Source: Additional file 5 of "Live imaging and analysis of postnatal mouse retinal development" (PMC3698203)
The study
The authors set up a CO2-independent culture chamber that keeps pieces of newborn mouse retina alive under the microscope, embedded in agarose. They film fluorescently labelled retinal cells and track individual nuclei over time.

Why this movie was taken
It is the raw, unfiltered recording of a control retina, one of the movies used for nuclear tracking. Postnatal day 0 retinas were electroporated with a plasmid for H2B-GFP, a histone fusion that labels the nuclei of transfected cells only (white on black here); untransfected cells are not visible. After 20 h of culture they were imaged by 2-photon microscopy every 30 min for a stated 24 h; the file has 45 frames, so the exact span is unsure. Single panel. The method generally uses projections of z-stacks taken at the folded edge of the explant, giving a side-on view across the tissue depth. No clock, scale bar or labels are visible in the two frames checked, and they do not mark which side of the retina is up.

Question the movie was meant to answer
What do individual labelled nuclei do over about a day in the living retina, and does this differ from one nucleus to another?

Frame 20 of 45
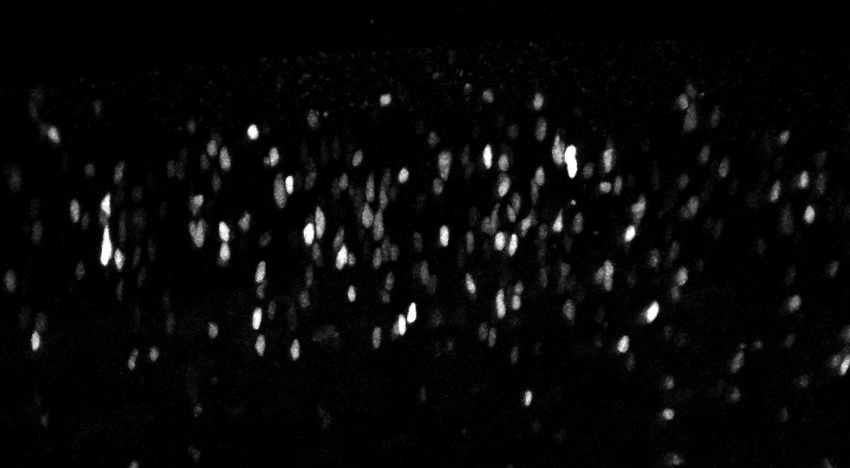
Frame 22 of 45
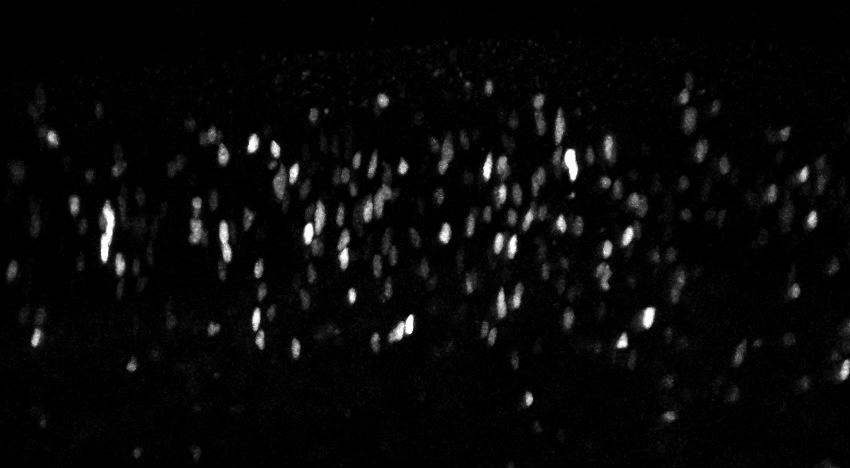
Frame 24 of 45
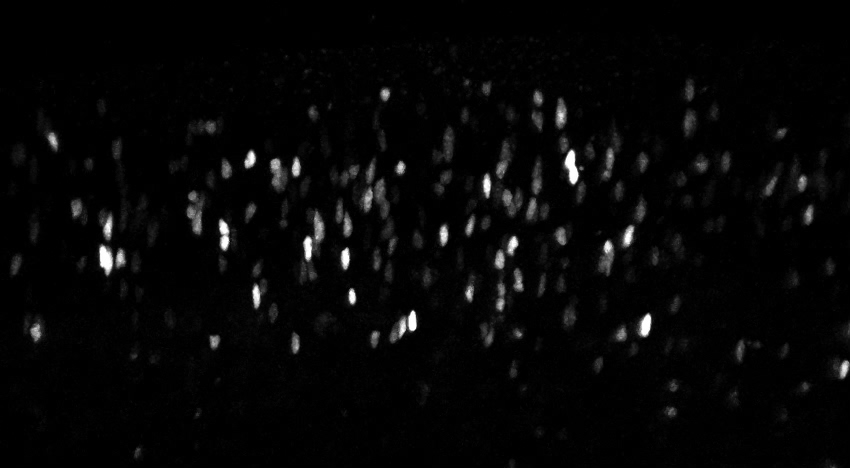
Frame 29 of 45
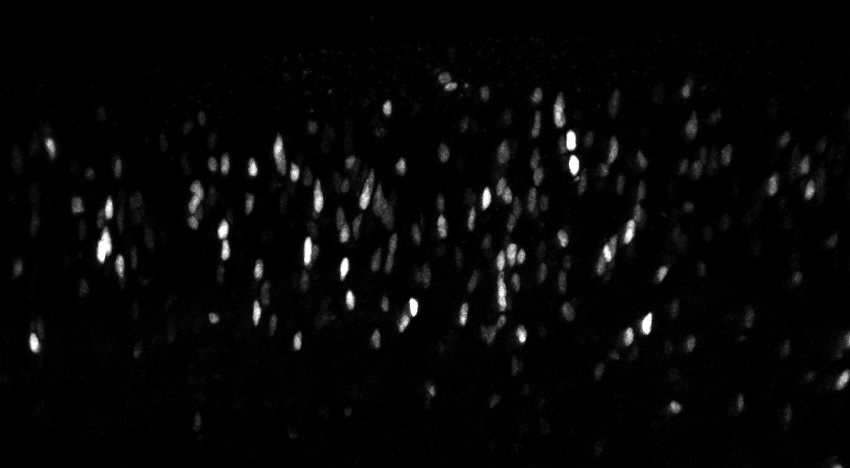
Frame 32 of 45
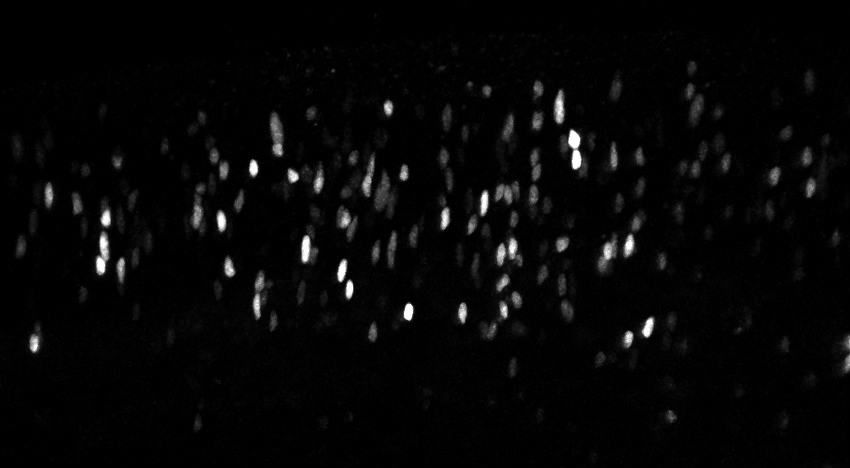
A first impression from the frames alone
Sisters repeatedly leave the mitotic zone one far ahead of the other. Three traced divisions show a leader dropping several nuclear lengths while its sister lingers; after frame 38 the leader stops beside a bright neighbour within one interval and then hardly moves. A fast drop followed by arrest resembles release into a free radial track more than slow random drift. Unequal inheritance of the basal process is another explanation. The asymmetry is seen; cause and fate are unknown.

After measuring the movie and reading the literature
Sister nuclei leave the retina's edge in turn
After a cell divides at the outer edge of the newborn mouse retina, one daughter nucleus often gets more than a nuclear length ahead of its sister, a staggered departure already known from mouse cortex and fish retina and not shown here to exceed chance.

When a retinal progenitor divides at the apical edge, both daughter nuclei must travel back into crowded tissue. The first reader saw one leave far ahead of the other in three divisions and suggested release into a free track.

What fails comes first. Gaps between sisters are no larger than gaps between daughters reshuffled among the five divisions traced here (p 0.23 to 0.61). That test is weak at five divisions, but it does not support a special sister asymmetry. My attempt at a background step distribution failed its positive control. And one of the reader's three pairs, at far left, does not behave as described: the full mother signal stays in the paired spot for three frames, and the sisters later lie side by side.

What holds is narrower. In 4 of 5 divisions one nucleus gets more than a nuclear length ahead within an hour, and in 3 of 5 the leader moves 50 px or more in the first 30 minutes. H2B signal supports sister identity directly in two (17k to 8.0k plus 7.2k; 8.3k to 3.4k plus 3.4k), by difference in the right-centre pair, and weakly at x~505, where the leader overlaps another nucleus. Fast drop then near-arrest is seen in 2 of 5. The centre leader passes a resident nucleus and keeps going. The stop beside a bright neighbour is one event, in projection.

In S4, an independent recording, 2 of 3 author-coloured divisions show a leader. Timing varies: the blue pair separates only about four hours after its circled mitosis, and the red pair not at all by the end. S6 is the same recording as the main movie, and S2 shows no division at every third frame.

The best reading is ordinary sequential departure after division. In mouse cortex the daughter that inherits the basal process leaves first, quickly and then more slowly; in zebrafish retina basal process inheritance helps the more basal sister. Here neither process nor fate is labelled, so cause is untested, and independent random departure remains a serious rival. A free radial track cannot be tested, because untransfected cells are invisible.

The source paper pictures leading and trailing sisters in Figure S2 and Figure 2, without comment in the passages I read; Figures 1, 3 to 6, S3 and Additional file 8 show no sister comparison. Only the postnatal mouse setting is new.

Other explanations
1. Independent departure times of equal daughters (random, crowding, passive displacement), about 0.4. For: reshuffled daughters give the same gaps; C, S4 red and S4 blue vary widely in timing; followers later draw level in Faint, S4 green and S4 blue. Against: first steps of 50-70 px then near-arrest in A and F look directed, but no valid background step distribution exists, so this is untested.
2. Early fate difference, about 0.07, can coexist with the main reading. For: in fish the more basal sister is more often Ath5+. Against: no marker; S4 sisters converge within about 3.5 h.
3. Wrong linking, about 0.03 for A, B and Faint, higher for F. Against: signal halving and appearance in an empty spot.
4. 'Release into a free radial track': untestable, since untransfected cells are invisible. 'Fast drop then arrest' as its signature holds in only 2 of 5.

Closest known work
Nearest: PMC5931692 (passages opened), mouse embryonic cortex: sister nuclei depart sequentially, the basal-process-inheriting daughter first, with a fast then slower phase. Same pattern; tissue and age differ, and it has membrane label.
PMC4309187 (passages opened): review, 'priority boarding' of the process-inheriting daughter; lists mouse and rat retina among tissues with unequal basal process inheritance.
PMC7679139 (passages opened): zebrafish retina; the future Ath5+ sister moves more basally in most cases, helped by basal process inheritance.
PMC2791877 (passages opened): zebrafish retina, stochastic migration; no sister lag in passages found.
PMC6139133 (passages opened): mouse retinal slices; sister and daughter not in the passages beyond references.
PMC5084647: not in the open collection.
Left as new: only the setting, early postnatal mouse retina. No paper measuring sister lag there was found in 7 searches.

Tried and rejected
Background step distribution from automatic linking: the strict linker found no step of 40 px or more, so it missed the known drops (failed positive control); the loose linker gave 4.3% such steps, equally down and up (187, 181), mostly false links. Not used. First sister test had wrong later depths for B; redone. S4 pairs in the chance test dropped from the main result because of their alignment. 'The gap usually shrinks', in my first report, was too broad: it closes in Faint, S4 green and S4 blue, narrows in A and F, does not close in B. The bright pair x~575 f10-17 has no mitotic figure; the f45 division has no later frames; the x~690 cluster was too crowded. Divisions were found by eye, so clear, separating ones may be over-represented.

